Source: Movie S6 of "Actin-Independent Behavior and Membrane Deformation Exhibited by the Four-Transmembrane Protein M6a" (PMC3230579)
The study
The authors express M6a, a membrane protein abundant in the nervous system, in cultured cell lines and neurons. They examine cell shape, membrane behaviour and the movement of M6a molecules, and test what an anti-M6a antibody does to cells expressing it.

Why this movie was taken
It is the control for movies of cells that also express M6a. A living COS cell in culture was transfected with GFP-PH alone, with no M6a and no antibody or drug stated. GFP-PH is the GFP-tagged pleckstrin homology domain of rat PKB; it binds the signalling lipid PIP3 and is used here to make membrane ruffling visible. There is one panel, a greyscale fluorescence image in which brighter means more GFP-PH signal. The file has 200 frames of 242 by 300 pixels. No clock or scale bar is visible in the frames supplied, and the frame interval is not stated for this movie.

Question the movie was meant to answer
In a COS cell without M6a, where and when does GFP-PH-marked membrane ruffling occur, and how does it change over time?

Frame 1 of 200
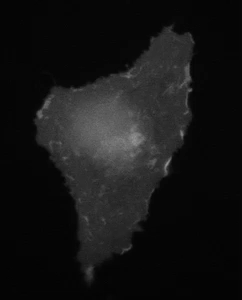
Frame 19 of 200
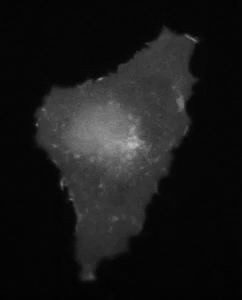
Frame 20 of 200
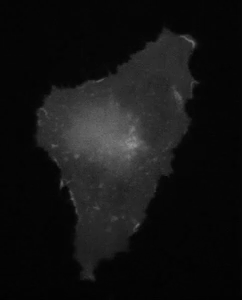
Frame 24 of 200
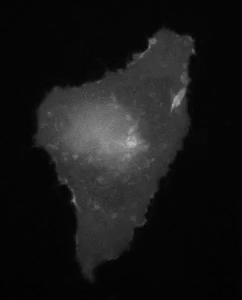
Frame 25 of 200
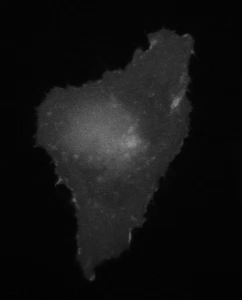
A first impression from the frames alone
The perinuclear GFP-PH compartment compacts and moves against the nucleus while peripheral ruffling continues. Seen: the compartment starts as loose, separate puncta and short branches (frames 18 to 47). It becomes a tighter focus with short radiating extensions (63 to 94), then a compact body against or overlapping the nuclear glow (114 to 200), with a brighter spot or short rod inside. My notes put its signal at about 1.3 rising to 1.7 times the nuclear glow, mostly by frame 150. Known: recycling endosomes and Golgi gather near the centrosome by dynein transport, and the PKB PH domain binds PIP3 and PI(3,4)P2. Inference: ruffle-derived membrane may be collecting in a pericentrosomal recycling compartment, or Golgi may be compacting. Cell thickening or phototoxic stress could also do this. The background concerns only marginal ruffles, so this slow change is unexplained. The ratio cancels the whole-image brightness jumps but not focus drift.

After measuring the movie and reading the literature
Inner membrane cluster tightens and shifts to centre
In the one cultured cell filmed without M6a, a loose group of glowing membranes beside the nucleus drew together and slid to the middle of the cell while small glowing dots moved mostly inward towards it, which looks like ordinary gathering of internal membranes around the cell's centre.

No test of organelle identity is possible here: the movie has one channel, no centrosome, Golgi or Rab11 marker, no mutant probe and no z-stack. What follows describes one cell, the only control cell filmed.

A group of GFP-PH-bright membranes beside the nucleus starts as loose puncta and short branches and becomes a single bright body. The first reader saw this correctly. Tightening is mostly one early episode: its radius of gyration falls from 9.1 to 7.0 px by about frame 75, then rises slightly, and its half-maximum area hardly changes. Over that episode the core brightens and the surrounding zone fades in 18 of 18 analysis settings. Core brightness relative to the nucleus rises from 1.58 to about 2.0, but unthresholded signal in the whole zone stays flat. The simplest reading is gathering, not added probe.

The body also moves about 13 px in two steps, while the far edge of the nuclear glow and the cell centroid keep their x positions. Movement to the cell centre describes this at least as well as movement against the nucleus: its distance from the centroid falls from 14.4 to 1.6 px. Focus is an insufficient cause, because the trend persists in sharpness-matched frames.

Tracking adds a transport direction. Of puncta that clearly move, 55 of 77 near the cluster and 50 of 58 farther out travel inward, and the best convergence points fall on the cluster. This fits inward traffic to a pericentrosomal compartment. Traffic is not one-way: a fragment leaves outward, and the bias is weak in frames 80-140. Whether the puncta come from ruffles is untested. Ruffling bursts do not predict growth, and ruffling declines while the cluster grows. Light stress or cell thickening may contribute.

It repeats in 0 of 1 testable movie. Before antibody, the S7 cell has a bright RFP-M6a group beside the nucleus with no matching GFP-PH body; at equal distance from the brightest GFP-PH point, M6a-bright pixels exceed the others by only about 0-0.2 times cytoplasm. That cell expresses M6a, so it cannot show what an M6a-free cell does.

The paper discusses only marginal ruffling for this movie, and Figure 4 shows a different experiment. The nearest paper I opened reports Golgi compaction in RPE1 cells; ruffle-to-Rab11 traffic in COS-7 is also known. What remains new is only that this probe displays it, in one unmarked cell.

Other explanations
1. RUFFLE-DERIVED MEMBRANE IS THE SOURCE (a version of the best explanation; about 25% that it is a main source).
For: puncta starting 55-110 px away move inward 50 to 8; COS-7 ruffle membrane can enter Rab11-positive vesicles (PMC2830936).
Against: rim activity does not predict cluster growth at lags 0-20 frames (|r| at most 0.15) and ruffling falls as the cluster grows; no punctum was traced from a ruffle into the cluster. Inward tracks near the edge may include surface ruffles or actin flow.

2. THICKENING OR FOCUS DRIFT as main cause (10%).
For: widefield; sharpness drops after about frame 160; glow around the cluster rises 2.10 to 2.32.
Against: sharpness matching and blur simulation; 13 px displacement; directed puncta. It may contribute to late brightening.

3. PHOTOTOXIC STRESS as trigger (about 20%; overlaps the best explanation).
For: 200 exposures, weaker ruffling.
Against: no blebbing seen, cell area rises 22,985 to 24,800 px. No low-light control: undecided.

4. RISING PIP3/PI(3,4)P2 ON THE COMPARTMENT (5%).
For: thresholded total rises 10-48% by the end.
Against: unthresholded zone signal is flat.

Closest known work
NEAREST: PMC7290758 (opened at passages): live RPE1 cells switch the Golgi between compact, centrosome-associated and spread modes, microtubule-dependently. Same: a loose juxtanuclear compartment compacting. Differs: Golgi and centrin markers, 3D, cell-cycle scale, no PH probe.

PMC2830936 (opened at passages): COS-7; R-Ras and integrins go from ruffles to Rab11-positive vesicles, with GFP-R-Ras also perinuclear. Same: cell type and inward route. Differs: probe; no compaction or centring in the passages read.

PMC8355319 (opened at passages): AktPH binds PIP3 and PI(3,4)P2 and marks ruffles and macropinosomes in macrophages; passages read do not describe a juxtanuclear pool.

PMC4761886 (opened at passages): GFP-PH-Akt in MDCK cells is basolateral and partly cytoplasmic.

PMC4648529 (opening only): influenza induces a pericentrosomal recycling compartment; infected cells.
PMC3698173 (opening only): dynein cargo transport can centre embryonic centrosomes.

LEFT AS NEW: only that GFP-PH displays the gathering and centring, in one unmarked cell.

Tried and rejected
Stage drift: rejected. Focus as main cause: rejected. Saturation, repeated frames: rejected. Ruffle bursts driving growth: no lagged correlation. Steady compaction: rejected; it ends near frame 75. My first claims of a robust 20% late gain and of no inward puncta stream are withdrawn: unthresholded signal is flat and tracking shows net inward movement. Gaussian-fit integrated signal discarded because it jumps near frame 170 when the fit changes. Unmasked zone sums replaced by edge-masked ones. Crashed scripts: checks (partly), 37 (wholly); redone or replaced. S1 and S9 lack the probe.

